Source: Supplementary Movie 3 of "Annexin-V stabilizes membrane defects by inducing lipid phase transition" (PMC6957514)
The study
The authors use high-speed atomic force microscopy (HS-AFM), fluorescence microscopy and simulations to study how annexin-V, a protein that binds negatively charged membranes when calcium is present and is implicated in membrane repair, affects the lipid membrane beneath it. The system is cell-free: synthetic lipid membranes on a flat mica support.

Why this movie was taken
It shows membrane patches without annexin-V, for comparison with later films in which the protein is added. The patches are DOPC/DOPS (50:50) lipid bilayers, made by briefly incubating small vesicles on mica and rinsing, so that no more vesicles arrive from solution. The buffer contains 2 mM calcium. There is no fluorescent marker: HS-AFM records surface height, with bright areas higher (membrane) and dark areas lower (bare mica). Single panel, field 375 nm x 375 nm (about 1 nm per pixel), 1 s per frame, 37 frames; the printed clock runs from 0 to 36 s. No scale bar is visible in the two frames checked.

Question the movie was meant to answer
How do small protein-free membrane patches on mica behave over time?

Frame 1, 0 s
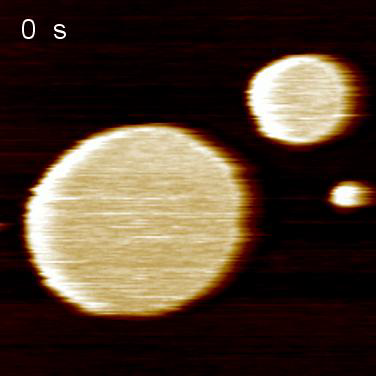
Lipids alone make up this system: DOPC, which is zwitterionic, and DOPS, which carries a net negative charge, assembled into fluid bilayers on mica. Both have unsaturated oleoyl chains, so at room temperature the molecules normally diffuse freely within each sheet. Mica is also negatively charged, and the 2 mM calcium probably helps bridge DOPS headgroups to it, so that vesicles adhere, rupture and flatten into patches. A patch's open edge is costly, because lipids there must curve over to hide their chains from water; this line tension favours a round outline, while adhesion holds the sheet down. With no annexin-V and no vesicles arriving, the film tests what these forces do by themselves: whether patches stay put, creep, exchange lipid or fuse.

At the start, three separate patches lie on bare mica, roughly 200 nm, 100 nm and 30–40 nm across. The two larger ones have smooth, nearly circular outlines, as expected if fluid lipid has already relaxed under line tension. Their interiors are level and without visible holes, consistent with single bilayers; the one-sided bright rim is probably a scanning-feedback effect rather than thicker membrane. The two larger patches come within a few tens of nanometres of each other, so even slight edge movement could bring them into contact.

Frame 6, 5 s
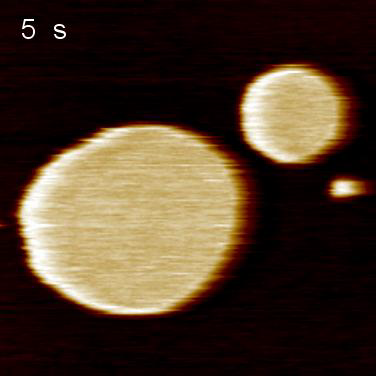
The patches prove mobile without any protein: the middle-sized patch slides bodily about 18 nm, mainly toward the large one, 12 nm of it in the first second and the rest as slow creep. It keeps its rounded outline, so the whole sheet probably glides over mica as its calcium-mediated contacts break and re-form; supported bilayers generally ride on a 1–2 nm water layer (PMC5449048). The smallest patch shifts about 8 nm toward the middle one, while the large patch moves only about 4 nm, so stage drift cannot explain the motion. Some push from the scanning tip remains possible, although the two movers travel in roughly opposite directions.

The large patch keeps its area and, by 5 s, its elongation; its outline merely shifts slightly away from the middle patch. The smallest patch starts to lose lipid: its footprint roughly halves between 2 and 5 s, with the main drop at 3 s. The middle patch shows no matching growth, its area only wandering by several percent, and the loss is about 1% of the large patch, too little to trace. Lipid transfer is therefore possible but unproven. Bare mica, about 25 nm wide at its narrowest, still separates the two larger patches, and none has fused.

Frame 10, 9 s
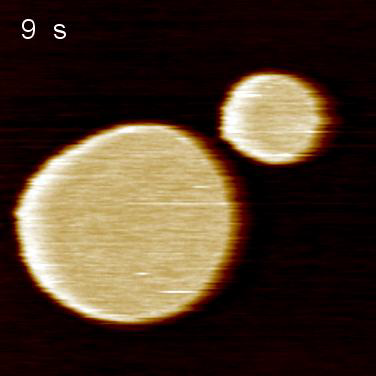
The smallest patch loses its lipid altogether, while the two larger patches survive and draw closer. It shrinks roughly in place, still at full brightness through 6 s, collapses to a faint remnant at 7 s and is absent at 8 s, so it did not simply slide out of view. A disc this small has much edge for its area, so line tension favours giving lipid up. Its lipid may pass to larger patches across the mica or through solution, or the scanning tip may help remove it. The survivors' areas fluctuate by more than the amount lost, so its fate cannot be traced.

The middle patch glides another 20 nm or so toward the large patch, mostly between 6 and 8 s, so its motion comes in bursts, as if mica contacts release intermittently. The large patch becomes less oblong, its length-to-width ratio falling from about 1.19 to 1.12: one flank advances about 8 nm while the side beneath its neighbour retreats, probably line tension rounding fluid lipid. Because that side draws back, the gap narrows only modestly despite the slide, to roughly 20 nm, and shows no clear bridge.

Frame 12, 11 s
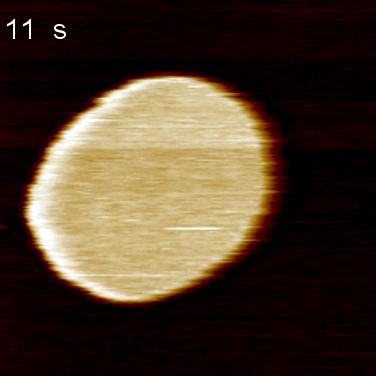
The two surviving patches fuse into one bilayer, and line tension quickly reshapes it. The image at 10 s catches the event partway through: its lower part still shows the large patch exactly as it was at 9 s, while above one scan line the gap is filled and both patches are one sheet. The right-angled notch on that line is therefore most likely the moment of fusion written into a line-by-line image, not a notch that the membrane held. In the lines recorded after it, probably a tenth of a second or so, lipid smooths the junction and the smaller patch's far edge pulls in by about 30 nm. Merging is expected because it shortens costly edge (PMC9097520), and it needs no protein here. The fusion line coincides with the near edge of the smaller patch, so the tip may have triggered contact; a last spontaneous slide is equally possible.

By 11 s the far edge has come in by more than 50 nm in all and the large patch's far flank has retreated up to about 20 nm, so the whole sheet reshapes. Its area matches the two parents combined, while its edge is roughly a quarter shorter, so lipid was redistributed rather than detectably lost. It is still oblong along the fusion axis, about 1.2 times longer than wide, so rounding is incomplete.

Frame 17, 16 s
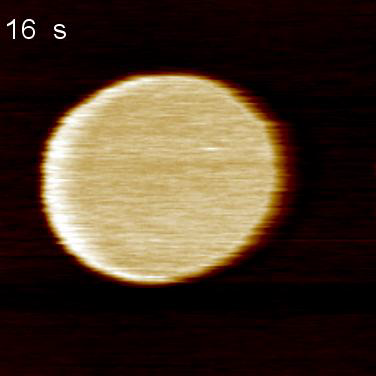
Line tension rounds the fused bilayer fastest just after fusion, then stalls. Between 11 and 12 s the lobe inherited from the large patch pulls in by nearly 10 nm and the sheet's length-to-width ratio falls from about 1.22 to 1.14; after that it stays between roughly 1.13 and 1.17. The long axis turns away from the fusion axis instead of disappearing, so something, perhaps mica contacts, resists the last of the rounding, although the blurred trailing edge exaggerates it. The level interior shows no seam, consistent with the parents' lipids now forming one continuous fluid bilayer.

The sheet also shifts toward the side opposite the retreating lobe: by 16 s the lobe has retreated about 15–20 nm in all while that far edge has advanced about 10 nm, mostly from 14 s. Reshaping alone could move both edges, but a small glide over mica, as before fusion, probably contributes. The footprint falls by about 5%, more than its second-to-second scatter. Lipid loss from the edge is possible, but tighter packing or distortion of a moving sheet in a line-by-line scan could also account for it. Corners and flattened stretches come and go along the rim, perhaps from edge fluctuations or transient mica contacts.

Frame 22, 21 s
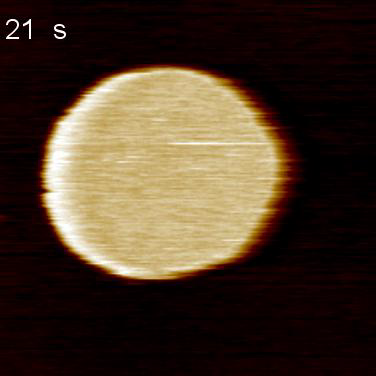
The fused bilayer pauses as a slowly wandering, near-round sheet that keeps its lipid. Its height and width change by no more than about 1%, so its area is essentially constant. A large patch has much less edge per unit area than the tiny one that vanished, so it has less to gain by giving up lipid. Rounding remains stalled: the sheet stays roughly 10–15% longer along one axis, perhaps because mica contacts hold it, although the blurred trailing edge exaggerates this.

The upper and lower edges move together by about 6 nm, so the whole sheet shifts without reshaping. It may be gliding, but with no second patch as a reference, stage drift is equally possible. Along the rim, blunt corners and flattened stretches appear and disappear within a second or two, up to the small nick at 21 s. Near a circle, line tension opposes small ripples only weakly, so thermal edge fluctuations are likely, with some contribution from line-by-line scanning.

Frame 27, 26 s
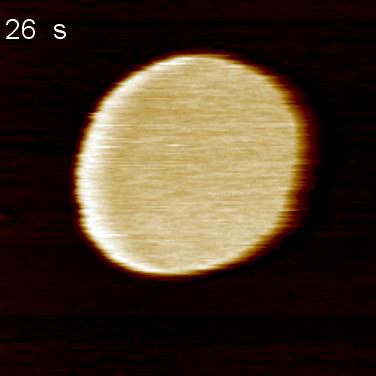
The fused bilayer breaks from its slow wandering into a burst of creep, its centre shifting about 25–30 nm with no protein present. The rear gives way first: its lower flank draws in by about 8 nm at 23 s while the other edges hold. From 24 s front and rear move together. The leading upper flank advances about 10 nm in each second, while the rear side forms a blunt corner at 24 s, pulls in by 17 nm at 25 s and ends over 30 nm back; the side facing directly away from it makes most of its advance, about 13 nm, only in the last second. The lower edge hardly moves. Such unequal motion cannot come from stage drift alone. Calcium-mediated contacts probably release at the rear, letting line tension pull that edge in and fluid lipid flow forward. Streaks peaking at 24 s leave open a nudge from the scanning tip.

The area stays within a few percent, so most lipid is redistributed rather than lost. By 26 s the smooth sheet is still slightly oblong, but along an oblique axis, so any mica contacts holding its former elongation were temporary.

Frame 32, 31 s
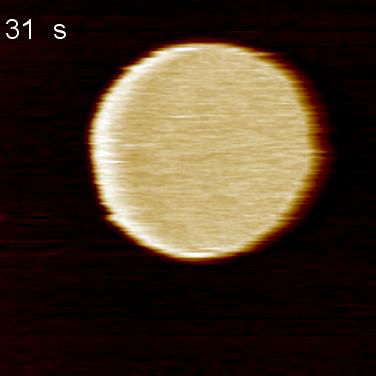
The fused bilayer creeps on and rounds up as it goes, its centre moving about 20 nm with most of the shift done by 29 s. The trailing flank gives way first: it flattens and pulls inward by about 10 nm at 27 s while most other edges barely move. By 28 s most of the outline has stepped forward by roughly 10 nm, and after 29 s the sheet mainly jitters. This order again suggests that rear mica contacts release and line tension draws lipid inward, with some glide. Stage drift could add to the common shift but not to the reshaping.

The oblique long axis shortens by about 12 nm while the axis across it lengthens by only about 5 nm, leaving a nearly circular sheet, about 1.06 times longer than wide. The footprint is about 3% smaller than before, a small step that persists once the sheet stops. Fluid lipid has thus mostly been redistributed, though slight loss, tighter packing or scan distortion cannot be separated. A blunt rear corner at 29 s smooths by 30 s, and a tiny tooth nearby at 31 s is probably edge fluctuation, a brief mica contact or motion during scanning.

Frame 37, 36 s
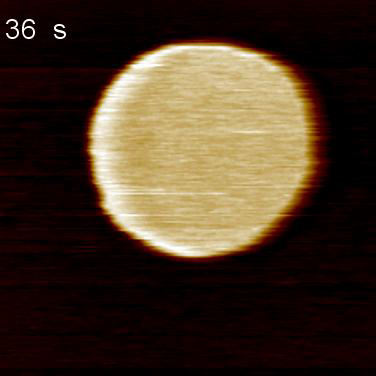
The fused bilayer pauses: its fluid edge keeps fluctuating, but the sheet neither travels nor changes shape overall. Its outer limits stay within about 5 nm of where they were at 31 s, and its area stays the same within a couple of percent, so no lipid loss is detectable here. Near a circle, line tension has little left to gain by reshaping it, and the renewed pause after several seconds of creep fits intermittent release from mica contacts. It also argues against steady stage drift as the source of the earlier travel. Interior streaks recur from 33 s without any matching displacement, so streaks alone do not signal a push from the tip, though these are weaker than those seen during the creep.

The tooth seen at 31 s is gone by 32 s, while a blunt point on the opposite rim smooths by 33 s and a smaller one appears there at 35 s. A flattened flank at 34 s and a shallow corner at 36 s are similarly brief, probably thermal edge motion or passing contacts, partly sharpened by line-by-line scanning. Without protein, then, this patch ends the movie still smooth-edged and pliable.

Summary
Lipids alone drive this system. Adhesion, probably aided by calcium, holds fluid DOPC/DOPS bilayers to mica, while line tension at their open edges favours fewer, rounder patches. Three separate patches are present at 0 s. The middle one glides toward the large one in bursts, about 18 nm by 5 s and another 20 nm by 9 s, when roughly 20 nm of mica still parts them. The smallest shrinks from 3 s and is gone at 8 s. The remaining two fuse edge to edge while the 10 s image is being recorded, and the junction fills within that scan. Rounding is fast to 12 s, then stalls with the sheet 13–17% longer than wide through 23 s. The fused bilayer creeps about 50 nm between 23 and 29 s, slowing briefly at 27 s, with the rear flank first to give way at the start and again at 27 s. It is nearly circular by 29–31 s and barely moves to 36 s. Its area matches both parents at fusion but ends about 7–8% lower, mostly lost by 16 s and again by 29 s, so it mainly redistributes lipid, with slight loss possible. Mica contacts that hold and release would explain the intermittent motion, but they are inferred.

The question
Small protein-free patches are mobile and unstable as separate objects: they glide, fuse on contact and round up, and the smallest can disappear. The movie answers this clearly for one field. Frames 0–9 s show separate patches moving, with the smallest lost at 8 s; 10–11 s show fusion; 11–16 s show early rounding that stalls; 23–29 s show creep and further rounding of the merged bilayer. The causes are answered only partly. With one field and 36 s, the movie cannot exclude help from the scanning tip, which in other HS-AFM work can disrupt even strong molecular bonds (PMC7496922), and after fusion no second patch separates gliding from stage drift. It also contains no annexin-V, so it sets a baseline and shows nothing about the protein's effect.

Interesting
First, the smallest patch vanishes while larger ones persist. This could be size-dependent dissolution driven by line tension, with lipid passing to neighbours, or removal by the tip. The loss is certain; its route is not. Measure lifetime against patch size at several scan forces, and track dye-labelled lipid by fluorescence.

Second, the fused bilayer stays put for seconds, then creeps, with its rear first to yield. This could mean intermittent release of calcium bridges between DOPS and mica. I am moderately sure of the pattern, but not of the mechanism. Vary calcium and DOPS content, rotate the scan direction, and include a fixed landmark to remove drift.

Third, the junction between the patches fills within part of one scan, yet the merged sheet stays oblong for more than 10 s and completes its rounding only while it creeps. A freely fluid sheet this small should round far faster, so friction or pinning at mica probably limits it. I am fairly confident. The sharp notch at 10 s should not be timed as a real shape, because it most likely marks the scan line at which fusion occurred. Faster line rates, and softer or more hydrated supports, would test this.

